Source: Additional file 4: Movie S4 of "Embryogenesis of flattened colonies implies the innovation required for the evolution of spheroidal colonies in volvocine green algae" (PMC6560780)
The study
The authors film living embryos, and stain fixed ones, of two volvocine algae with flattened colonies, Gonium pectorale and Tetrabaena socialis. They compare them with relatives that build spheroidal colonies, either by inverting the embryo's cell layer (Volvocaceae) or by rotating daughter protoplasts (Astrephomene).

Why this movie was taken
It is the anterior view of T. socialis embryogenesis (strain NIES-571, untreated); a companion movie shows the anterior-lateral view. Anterior is the side with the mother cell's flagella. Mature vegetative colonies lie under an uncoated coverslip and are imaged by light microscopy with Nomarski optics. There is no stain: green is the chloroplast, and the transparent region opposite it is the apical end of a protoplast. Single panel, one image every 2 min, 1,800x speed; the printed clock runs from 00:00 to 03:00 (hours:minutes). Scale bar 5 µm. Embryos drifted and turned during filming, so image position and angle were adjusted by hand.

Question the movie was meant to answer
How do the cells divide, and how do the daughter protoplasts become arranged and change in shape or position, if at all, as seen from the anterior side?

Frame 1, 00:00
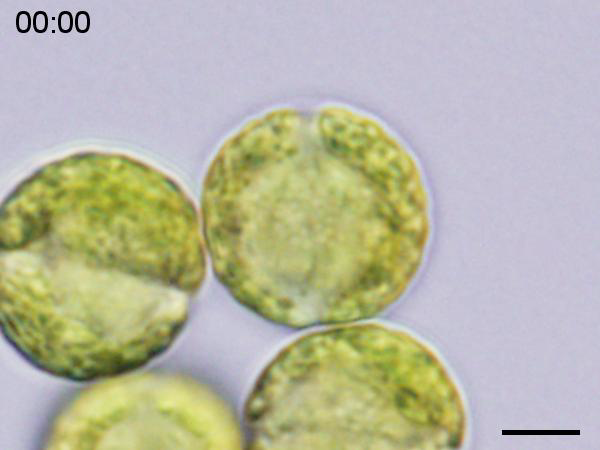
The four cells are most likely one mature *Tetrabaena socialis* colony, in which every cell can act as a mother and form a miniature daughter colony. Each has a cup-shaped chloroplast around clearer cytoplasm, which opens at the apical, flagellar end. In volvocine algae generally, the mother cell grows many-fold, then divides rapidly inside its own wall; two rounds suffice for Tetrabaena's four cells. In this species microtubules line the division planes (PMC5717801), and electron microscopy shows cytoplasmic bridges left between daughters (PMC3859500), though none of these can be resolved here. The movie asks whether the daughter protoplasts then rotate, bend as a sheet or change shape, as spheroidal relatives do, or simply stay where division puts them.

The best-placed mother cell, about 14 µm across, is seen down its anterior axis, so its chloroplast forms a rim around the pale cytoplasm. That rim is interrupted at two opposite points, one with a slight surface notch, which suggests the chloroplast is parting along the plane of the first cleavage. No distinct furrow yet crosses the centre, so I read it as entering first division. The neighbouring cell has a clear band between two chloroplast masses; it may be at a similar stage viewed obliquely, or slightly ahead.

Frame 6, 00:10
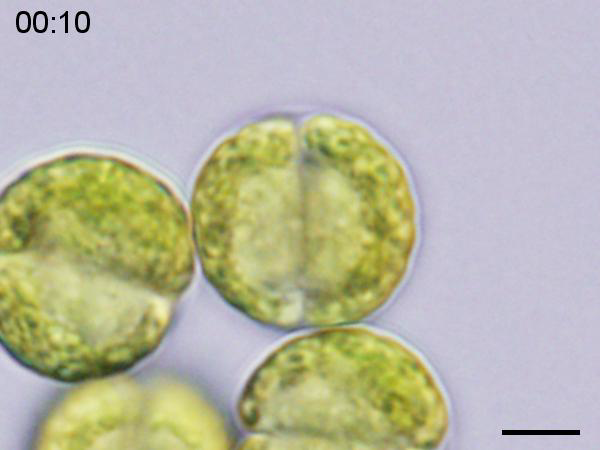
The mother cell is completing the visible, anterior part of its first cleavage, splitting its protoplast into two similar halves. A faint line enters the clear cytoplasm within minutes, more distinct first near the notched edge, and by 00:10 it joins both chloroplast gaps. The furrow probably advances from the notched side; its depth toward the posterior is hidden here. The overall diameter barely changes and a thin envelope spans the notch, so the cell is partitioning existing volume inside its wall, each half keeping a chloroplast rim.

Beneath this, phycoplast-type microtubules probably guide the furrow and membrane delivery. In fixed two-celled *T. socialis*, microtubules lie in the cleavage furrow and the dynamin-related protein DRP1 gathers beside the division plane (PMC5717801). In the relative *Chlamydomonas*, furrowing proceeds without myosin II and can continue without F-actin, so an animal-type contractile ring is unlikely.

The two lower neighbours also develop clearer division lines, so the colony is dividing nearly synchronously. The left cell changes little and may already have cleaved. No daughter rotation is evident yet.

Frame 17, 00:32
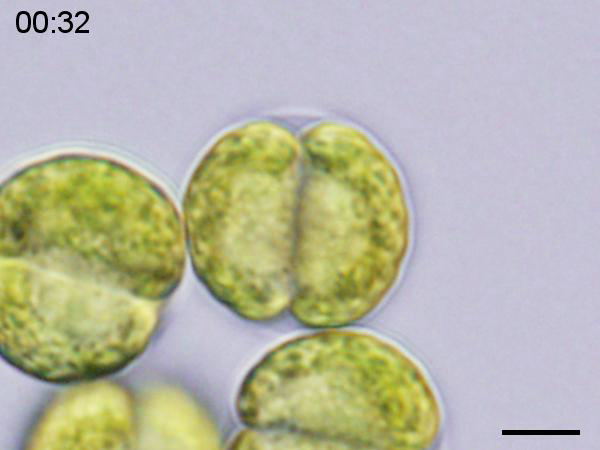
The embryo has settled into a two-cell stage, with cleavage giving way to rounding of the daughter protoplasts. The cleft at the far end of the first furrow, barely indented at 00:10, opens by about 00:20 and deepens by 00:32, while the originally notched end also widens. The mother wall still bridges that notch, so the protoplasts are rounding away from it inside an envelope that keeps them together. Cortical tension and completed membrane insertion probably drive the rounding.

The chloroplast at each daughter's ends now curves toward the cleavage plane, and the pale patch at the later-opening end has turned greener, consistent with each plastid reshaping around its own clear cytoplasm.

No second furrow is visible in any of the cells. Both daughters are probably preparing their next mitosis, as rapid S/M cycles alternate in *Chlamydomonas*. The halves become slightly offset along their interface, but this is too small, given drift and manual realignment, to call rotation.

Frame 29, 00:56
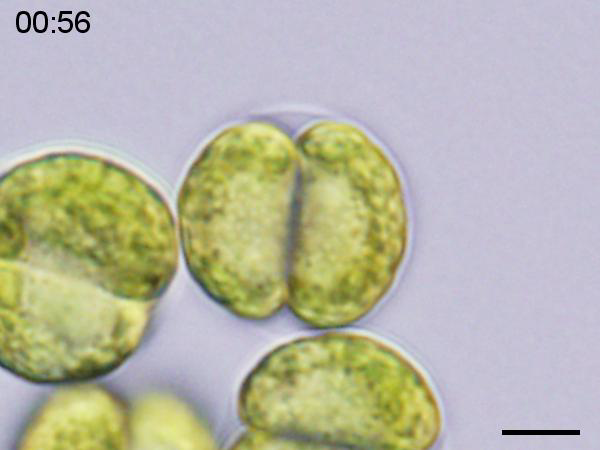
The embryo stays at the two-cell stage, and what progresses is the separation along its first cleavage plane. The boundary between the daughters becomes a darker, more continuous line through the middle, and the cleft under the mother wall widens slightly. This suggests that the two plasma membranes are becoming better defined or parting a little, though a small focus change could add contrast. Both ends of the pair stay close together, and the daughters neither swap places nor turn.

The visible first cleavage took about 10 minutes, whereas no second furrow has appeared in the 46 minutes since. In *Chlamydomonas*, DNA replication, mitosis and basal-body repositioning fill the gap between cleavages, and the same is probably happening here, unseen without stain. Neither daughter shows a clear new chloroplast gap like the one that marked the first plane.

The neighbouring embryos also remain two-celled in the parts visible, so the pause appears shared across the colony.

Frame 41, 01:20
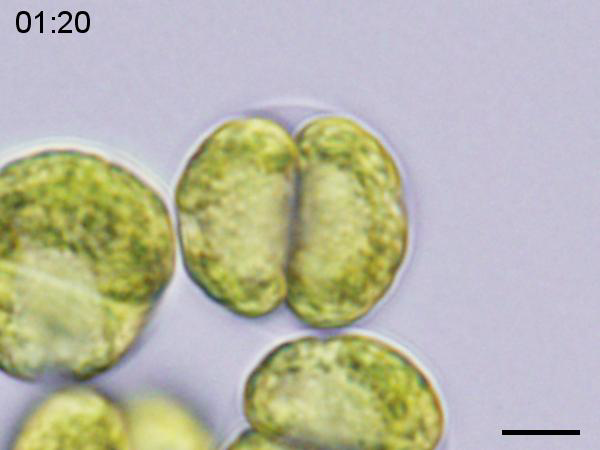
The two-cell pause is ending: both daughters are now preparing a second cleavage roughly perpendicular to the first. Each chloroplast rim thins on its outer side, opposite the first cleavage plane, from about 01:00, and both gaps are plain by about 01:12. The left daughter's plastid already ends in a rounded lobe beside its gap at 01:04 to 01:06, while the right daughter's gap shows by 01:12 and gains a slight notch. This repeats the gap that preceded the first furrow, but no new line crosses the clear cytoplasm yet.

Each plastid is probably constricting before the furrow. Chloroplasts generally divide with an FtsZ complex inside and a dynamin-related protein outside (PMC4164004), and in *Chlamydomonas* basal bodies with their rootlet microtubules help set the cell's plane. The right gap lies roughly 1 µm nearer the notched end than the left, so the two second furrows may not align exactly. If so, a small offset among the four cells could come from division itself, without daughter movement.

The left neighbour notches at its outer edge from about 01:08, and the lower one shows a notched pale break by 01:12, so re-entry into division is nearly synchronous. The first boundary stays put, with no rotation.

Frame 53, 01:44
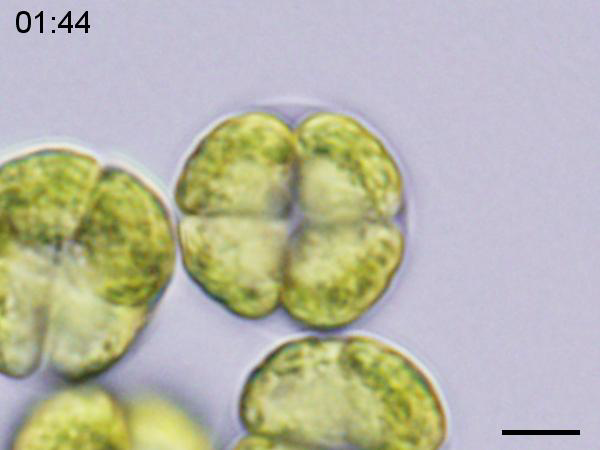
The embryo passes from two to four cells as both daughters cleave almost together, at right angles to the first plane, as is known for this species (PMC3859500). Faint lines appear in the clear cytoplasm at about 01:28 to 01:32, in register or nearly so with the chloroplast gaps. By 01:44 they are distinct boundaries, with a deep notch on the right daughter's outer side and a small opening where the four cells meet. At roughly 12 to 16 minutes, this visible cleavage is about as quick as the first, so the long intervening pause was probably cell-cycle preparation.

Although the right gap first opened nearer the notched end, the finished furrows lie only about 0.6 µm out of line, with the right one now slightly farther from that end. The near-square therefore arises directly from perpendicular division, without visible daughter rotation. Each daughter inherits outer chloroplast and clear cytoplasm facing the centre, probably placing their apical ends together. At this moment the four look much alike, so any difference among them has yet to develop. Bridges remain unresolved.

The left neighbour's second furrow crosses its chloroplast at about 01:34 to 01:36, within a few minutes of this embryo's; the lower one shows no clear second furrow yet.

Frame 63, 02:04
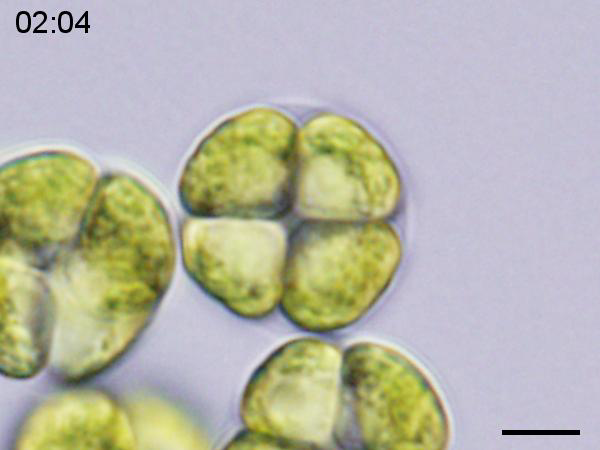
The embryo stays at four cells, and its daughter protoplasts are becoming distinct units that begin to shift slightly against one another in depth. The second furrows, still faint in places at 01:44, become firm boundaries by about 01:54. The inner corners then round slightly around the persistent central opening, probably as new plasma membrane is completed and cortical tension reshapes each quarter.

No protoplast leaves its place, and chloroplast stays outside with clear cytoplasm broadly toward the centre, so I see no rotation or sheet bending. The two diagonal pairs, nearly alike at 01:44, now diverge: one pair becomes paler, with clean pale edges, while the other darkens and gains shaded inner edges. The average brightness of the four barely moves. A focus change alone should push all four the same way, and a tilt of the whole embryo should set one side against the other. Opposite changes in diagonal pairs instead suggest that the pairs are moving apart along the viewing axis, though their outlines in plane show nothing of it.

The lower neighbour starts its second visible cleavage as a line in its chloroplast gap at about 01:46, and shows a notched boundary by 02:04. Its furrow trails this embryo's by roughly 14 to 18 minutes although its gap opened about as early, so division is only loosely synchronous.

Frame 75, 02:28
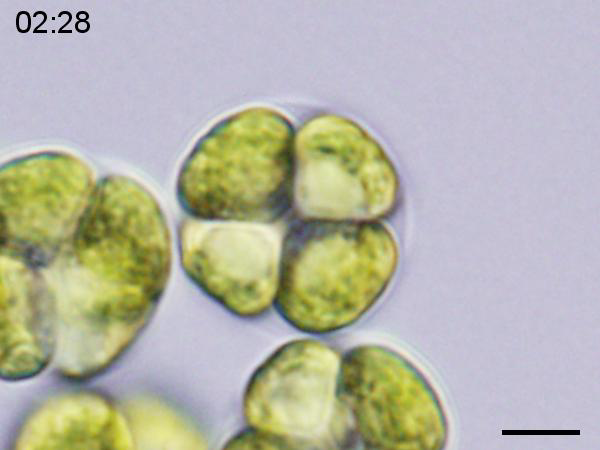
The embryo holds at four cells and has moved from dividing to settling, and the main change is a further slight shift between its diagonal pairs. No protoplast changes neighbours, and none shows the chloroplast gap that came before both cleavages. Division probably stops here, as expected for *Tetrabaena*, although only about 44 minutes have passed since the last furrows, less than the 50 to 60 minutes it took for gaps to open after the first cleavage.

The diagonal difference roughly doubles between 02:04 and 02:28, then is nearly level in the last few minutes. In the greener pair, one daughter loses its pale patch and its sister's diagonal partner becomes darker too; in the paler pair the clear zones grow brighter and rounder. Because the chloroplast is a basal cup, the fixed focal plane now probably cuts the greener pair nearer the base and the paler pair nearer the apical end, as if the greener pair had moved slightly anteriorly. The companion anterior-lateral movie shows the same kind of event from the side: after the second cleavage, neighbouring daughters slip past each other along the anterior-posterior axis by nearly 1 µm. This is a small sliding, not the daughter rotation known from *Astrephomene* (PMC5103382).

The lower neighbour's left daughter rounds at the outer end of its cleft, deepening the notch, so it follows the same post-cleavage rounding later. The left neighbour barely changes.

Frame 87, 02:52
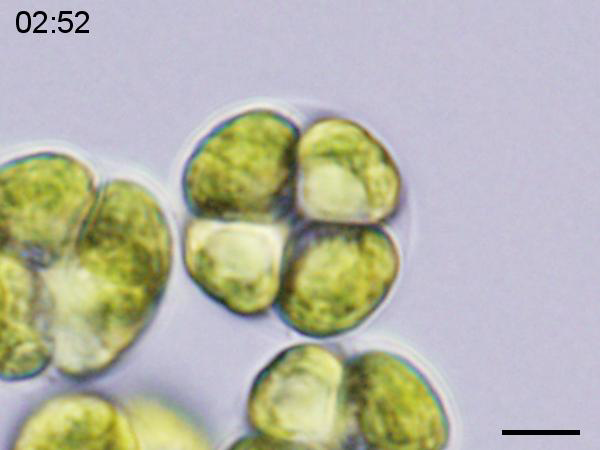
The embryo has stopped dividing, and its four daughters are holding the arrangement they have settled into. About 68 minutes have passed since the second furrows became distinct. That is longer than the 50 to 60 minutes between the first cleavage and the chloroplast gaps that announced the second, yet no new gap appears, which strengthens the case that two rounds are the full programme. In *Chlamydomonas*, a size-dependent regulator, CDKG1, is diluted with each round and helps set their number (PMC4841777), and something similar probably acts here.

The contrast between the greener and paler diagonal pairs creeps up only slightly and levels off by about 02:40, so the slight shift in depth is complete rather than an early stage of a turn. The greener pair still shows a greyish clear zone at the centre, and the paler pair keeps its clear areas, which fits apical ends gathered together without rotation or sheet bending. Cytoplasmic bridges, known to persist between *T. socialis* daughters (PMC3859500), may limit how far they can slide.

The embryo's outline changes by only about 0.1 to 0.2 µm. The left neighbour's cleft looks clearer, but this could be a small focus change rather than late rounding. New flagella, which grow inside the mother wall in this species (PMC3859500), may be forming, but they and new walls cannot be identified here.

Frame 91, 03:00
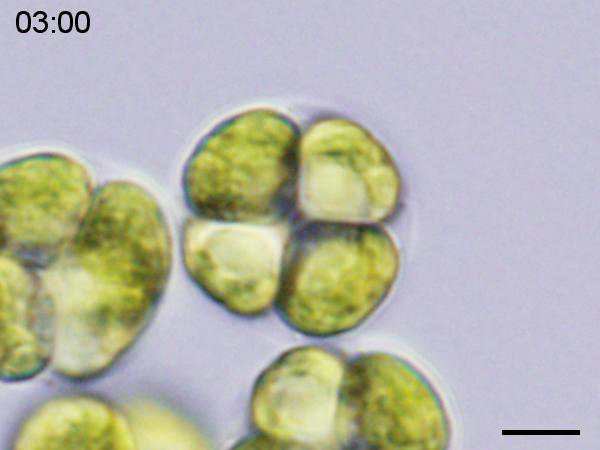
The embryo ends the movie as a resting four-celled daughter colony, with no visible change in the number, contacts or orientation of its protoplasts. Some 76 minutes after the second furrows became distinct, no chloroplast gap announces a third division, so the two-round programme looks complete. The clear zones also stay where they were, so neither late rotation nor sheet bending begins in this window.

The last image softens and blurs the neighbours' clefts, yet the contrast between the greener and paler diagonal pairs does not change. That contrast therefore does not depend on fine focus, which supports a real, lasting difference in how the two pairs sit in depth.

Seen from the anterior side, two perpendicular cleavages build the square colony, and the daughters then only round slightly and shift a little as diagonal pairs. This contrasts with inversion in Volvocaceae and daughter rotation in *Astrephomene* (PMC5103382). The size and direction of the shift need the anterior-lateral view. The daughters are still inside the mother wall, and hatching is not seen.

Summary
Each *Tetrabaena* mother cell subdivides its existing volume inside its own wall to make a miniature four-celled colony. At 00:00 the best-placed mother is entering division, with its chloroplast rim interrupted at two opposite points. A furrow joins these gaps by 00:10, and the two daughters part and round by 00:32.

They then pause. New chloroplast gaps open in both daughters from about 01:00 and are plain by 01:12, second furrows at right angles appear from about 01:28, and boundaries are distinct by 01:44. Division was probably paced by replication and mitosis, as in *Chlamydomonas*, and guided by the microtubules that line the division planes in fixed *T. socialis* (PMC5717801), but neither is visible here.

From 01:54 the four daughters round slightly. Between 01:44 and about 02:40 one diagonal pair turns greener and the other paler, probably as the pairs shift slightly in depth; the pattern then holds to 03:00 without a third division, neighbour exchange or hatching. The left neighbour cleaves within a few minutes of this embryo and the lower one about 14 to 18 minutes later, so the colony divides with loose synchrony.

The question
The mother cell divides by two perpendicular cleavages (00:10 and 01:44), which place the daughters in a near-square. The daughters keep those neighbours and contacts to 03:00. Their shape changes are small: rounding and cleft opening (00:32, then 01:54 to 02:28). I see no turning in the plane of view and no folding of the group.

The one rearrangement after division is a slight shift of the two diagonal pairs against each other. The pairs look alike at 01:44, then change in opposite directions while the average of the four hardly moves, which neither focus drift nor a tilt of the whole embryo explains well. The companion anterior-lateral movie agrees: about half an hour after its second furrow appears, neighbouring daughters slip past each other along the anterior-posterior axis by nearly 1 µm. From the anterior view alone, the direction is uncertain; the greener pair has probably moved anteriorly. Most clear zones stay toward the centre, so this is sliding rather than rotation or inversion.

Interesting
1. The diagonal pairs diverge only after the second cleavage is complete, so a slipping movement fits better than a difference set by tilted cleavage planes. Rounding inside a tight mother wall, with bridges holding neighbours together, may push alternate daughters up and down. I am fairly confident of the shift, much less of its cause or direction. Confocal stacks of living embryos, with basal bodies stained in fixed ones, and embryos freed from their wall would test it.

2. Chloroplast gaps preceded the visible furrow in both rounds, by roughly 16 to 30 minutes in the second, and in the lower neighbour by at least half an hour. The plastid may part early along a plane that basal bodies and microtubules have already set. I am fairly sure of the order, much less of the cause. Tubulin and FtsZ immunostaining through a time series, or brief microtubule inhibition, could separate plastid division from furrow placement.

3. The two-cell pause lasted about 78 minutes (00:10 to 01:28), whereas each visible cleavage took only 10 to 16, and a whole division cycle takes about 30 minutes in *Chlamydomonas* (PMC9448001). The embryo in the companion movie also waits over an hour, with furrows first seen at about 00:12 and 01:28, so the pause is not peculiar to this embryo. Replication or mitosis may be slow, or coverslip conditions may delay both. Filming under gentler mounting, with DNA staining of timed samples, would show which phase fills the pause.

